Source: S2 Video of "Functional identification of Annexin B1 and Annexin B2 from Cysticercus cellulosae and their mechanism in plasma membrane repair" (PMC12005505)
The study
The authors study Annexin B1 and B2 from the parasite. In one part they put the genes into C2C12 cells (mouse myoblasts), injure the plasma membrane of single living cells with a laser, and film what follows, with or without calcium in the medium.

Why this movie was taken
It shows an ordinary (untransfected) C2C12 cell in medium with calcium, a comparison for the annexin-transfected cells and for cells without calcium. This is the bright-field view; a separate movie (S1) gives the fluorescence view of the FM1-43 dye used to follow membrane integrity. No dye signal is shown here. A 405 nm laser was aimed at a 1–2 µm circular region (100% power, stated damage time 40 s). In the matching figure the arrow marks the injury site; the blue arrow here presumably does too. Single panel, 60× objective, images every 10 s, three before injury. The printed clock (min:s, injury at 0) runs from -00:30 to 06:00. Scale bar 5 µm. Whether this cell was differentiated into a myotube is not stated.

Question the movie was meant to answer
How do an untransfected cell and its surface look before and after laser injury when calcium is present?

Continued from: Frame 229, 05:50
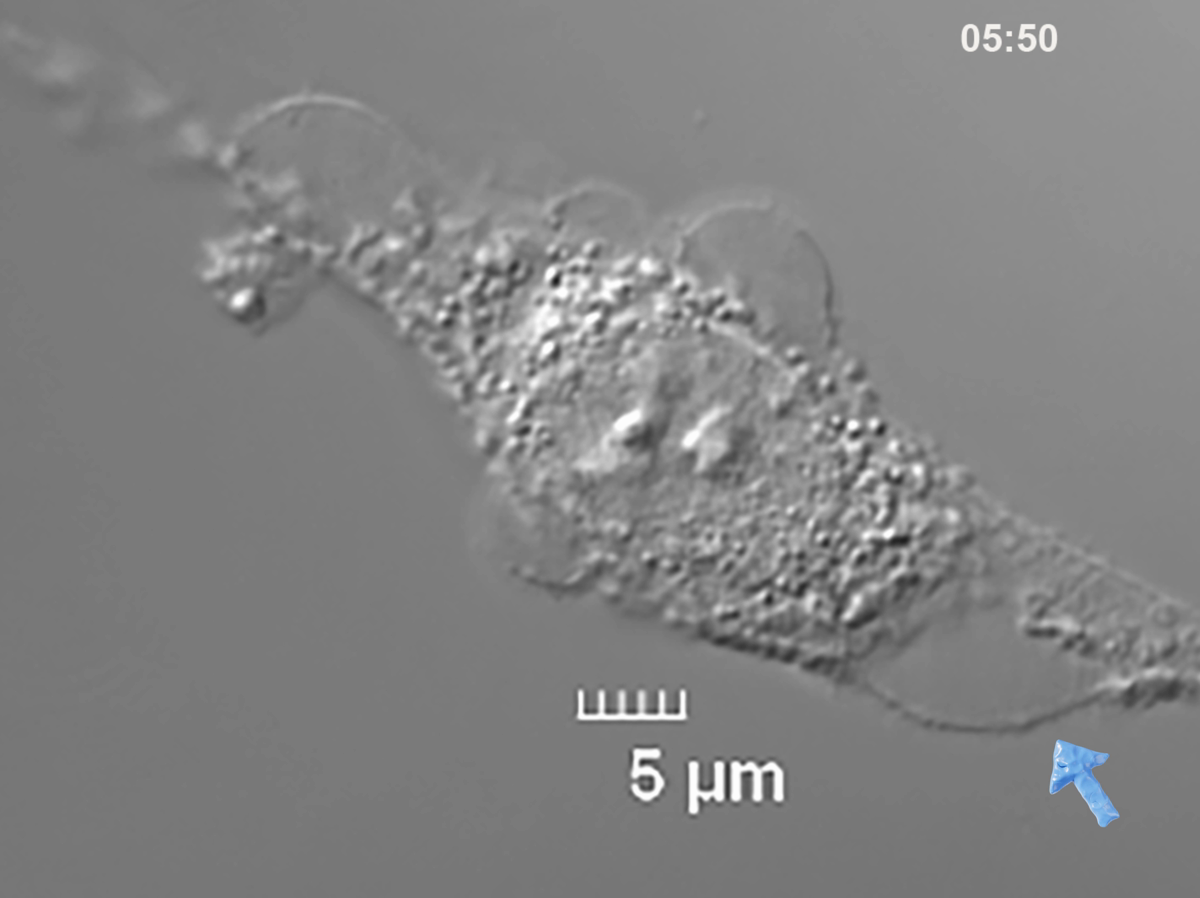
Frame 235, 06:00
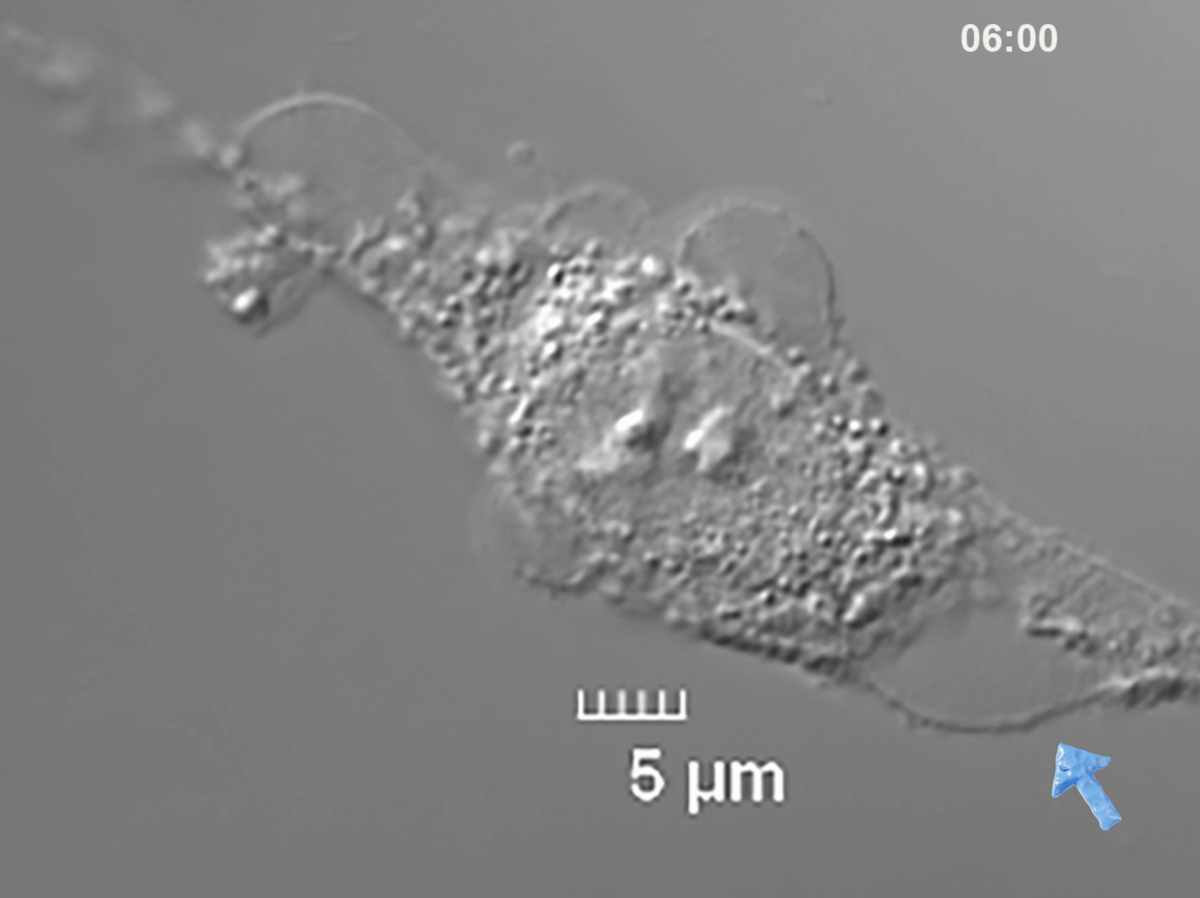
The cell ends the recording with its distant blebs still inflated six minutes after wounding. Over these ten seconds the largest bleb, the wound-side dome and the far rounded body hold their places relative to the nucleoli, so forces on the surface are close to balanced. No effective actomyosin cortex has visibly retracted the blebs. The wound-side dome, by contrast, has given back most of what it regained: it is again within about 0.1 µm of its depth just after injury, and its lost shading has never returned.

Only the tether moves clearly: beside the smaller bleb, a ring-like knob about 1 µm across now stands off the surface, apparently joined by a very faint thread where only a beaded stub showed before. This weakens my suggestion at 05:50 that the knob had been shed; the flexible tether more likely swung back into focus, though a passing vesicle is possible.

With calcium present, this untransfected cell has kept its nucleus and overall form without regaining its pre-injury surface. Persistent blebs and a sagging wound-side dome do not indicate full recovery, but shape alone cannot tell a closed hole from an open one; that needs the FM1-43 record.

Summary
An adherent cell's shape depends on a sealed plasma membrane, the actin cortex beneath it, internal pressure and anchorage to the dish. Before injury (-00:30), this myoblast was spread, with a smooth, bleb-like dome beside the arrowed site. By 00:00 the dome had sunk by about 0.6–1 µm and lost its optical shading, probably because cytosol escaped or was diluted, and the cell had lengthened by about 1 µm on the wound side. Clear blebs had already begun to rise far from the wound, where membrane probably detached from cortex as calcium entry activated myosin and calpain, perhaps with osmotic swelling. The largest grew quickly until about 00:40, then only crept outward, by about 0.7 µm from 01:30 to 06:00.

From about 00:50 the cell shortened from both ends, steadily at first and ever more slowly later. Granules of the far process and those beyond the wound each came nearly 2 µm closer to the nucleus than at their farthest. The rounded body at the far tip lagged, then recoiled by about 1 µm at 01:40, probably as an attachment let go. The wound-side dome partly refilled around 01:50–02:00, but from about 03:10 it slowly sank back almost to its post-injury depth. The distant blebs stayed inflated and the nucleus remained recognisable to 06:00. The whole cell also slid by about 8 µm, to which stage drift may contribute.

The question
Partly. Before injury the cell is elongated, with one large, smooth dome already present (-00:30). Afterwards that dome is indented (00:00–01:40), partly refills (02:00–03:10) and sags again (by 05:50), while distant blebs appear from 00:00 and persist to 06:00. The cell shortens without gross rupture, but does not regain its original surface. The movie therefore answers clearly how the shape changes. It cannot show calcium entry, when the membrane reseals or whether the cell survives, since persistent blebs also occur in dying cells.

The matching FM1-43 movie (S1) adds a caution. The same cell's dye signal rises from about 00:30 beside the wound, spreads to granules near the nucleus and is still rising at 06:00. In other myoblasts a plateau in dye entry is taken as successful repair and unabated entry as failure (PMC7432481), so this record does not show completed resealing, although dye already inside could keep spreading. The calcium-free cell (S3, S4) also takes up dye, and it carries many small round blebs but raises no comparable large dome. With one cell per condition, and different starting shapes, these cannot show what calcium or annexins contribute.

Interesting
1. The distant blebs inflate and do not retract for about five minutes, whereas blebs in other cells are typically retracted over 1–2 min (PMC4632591). Cortex reassembly may be impaired by calcium overload, ATP loss or laser stress. The persistence is clear; its cause is uncertain. Live actin, myosin and ATP reporters, with sublethal laser and calcium-free controls, would test this.

2. The wound-side dome refills and then deflates while the distant blebs do not. A partly closed or reopening hole could do this, as could exchange of cytosol with the cell body. I am fairly sure of the shape change (0.3–0.4 µm each way), not of the cause. Imaging FM1-43 and a volume marker in the dome together would test it.

3. The rounded body's recoil at 01:40, and the thinning, beaded strand beyond it by 02:20, suggest loss of adhesion by contraction or calpain. The strand is out of focus, so its beading is less certain. Paxillin imaging with myosin or calpain inhibitors, plus fiducial beads to remove drift, would help.

4. A thread with a knob repeatedly appears beside the smaller bleb (02:30–06:00). It could be a membrane tether or a budding vesicle. Small round protrusions were already on this flank before injury, so it need not be a product of the wound, and shedding is unproven. Fast three-dimensional imaging of a membrane marker with ESCRT-III would distinguish these.

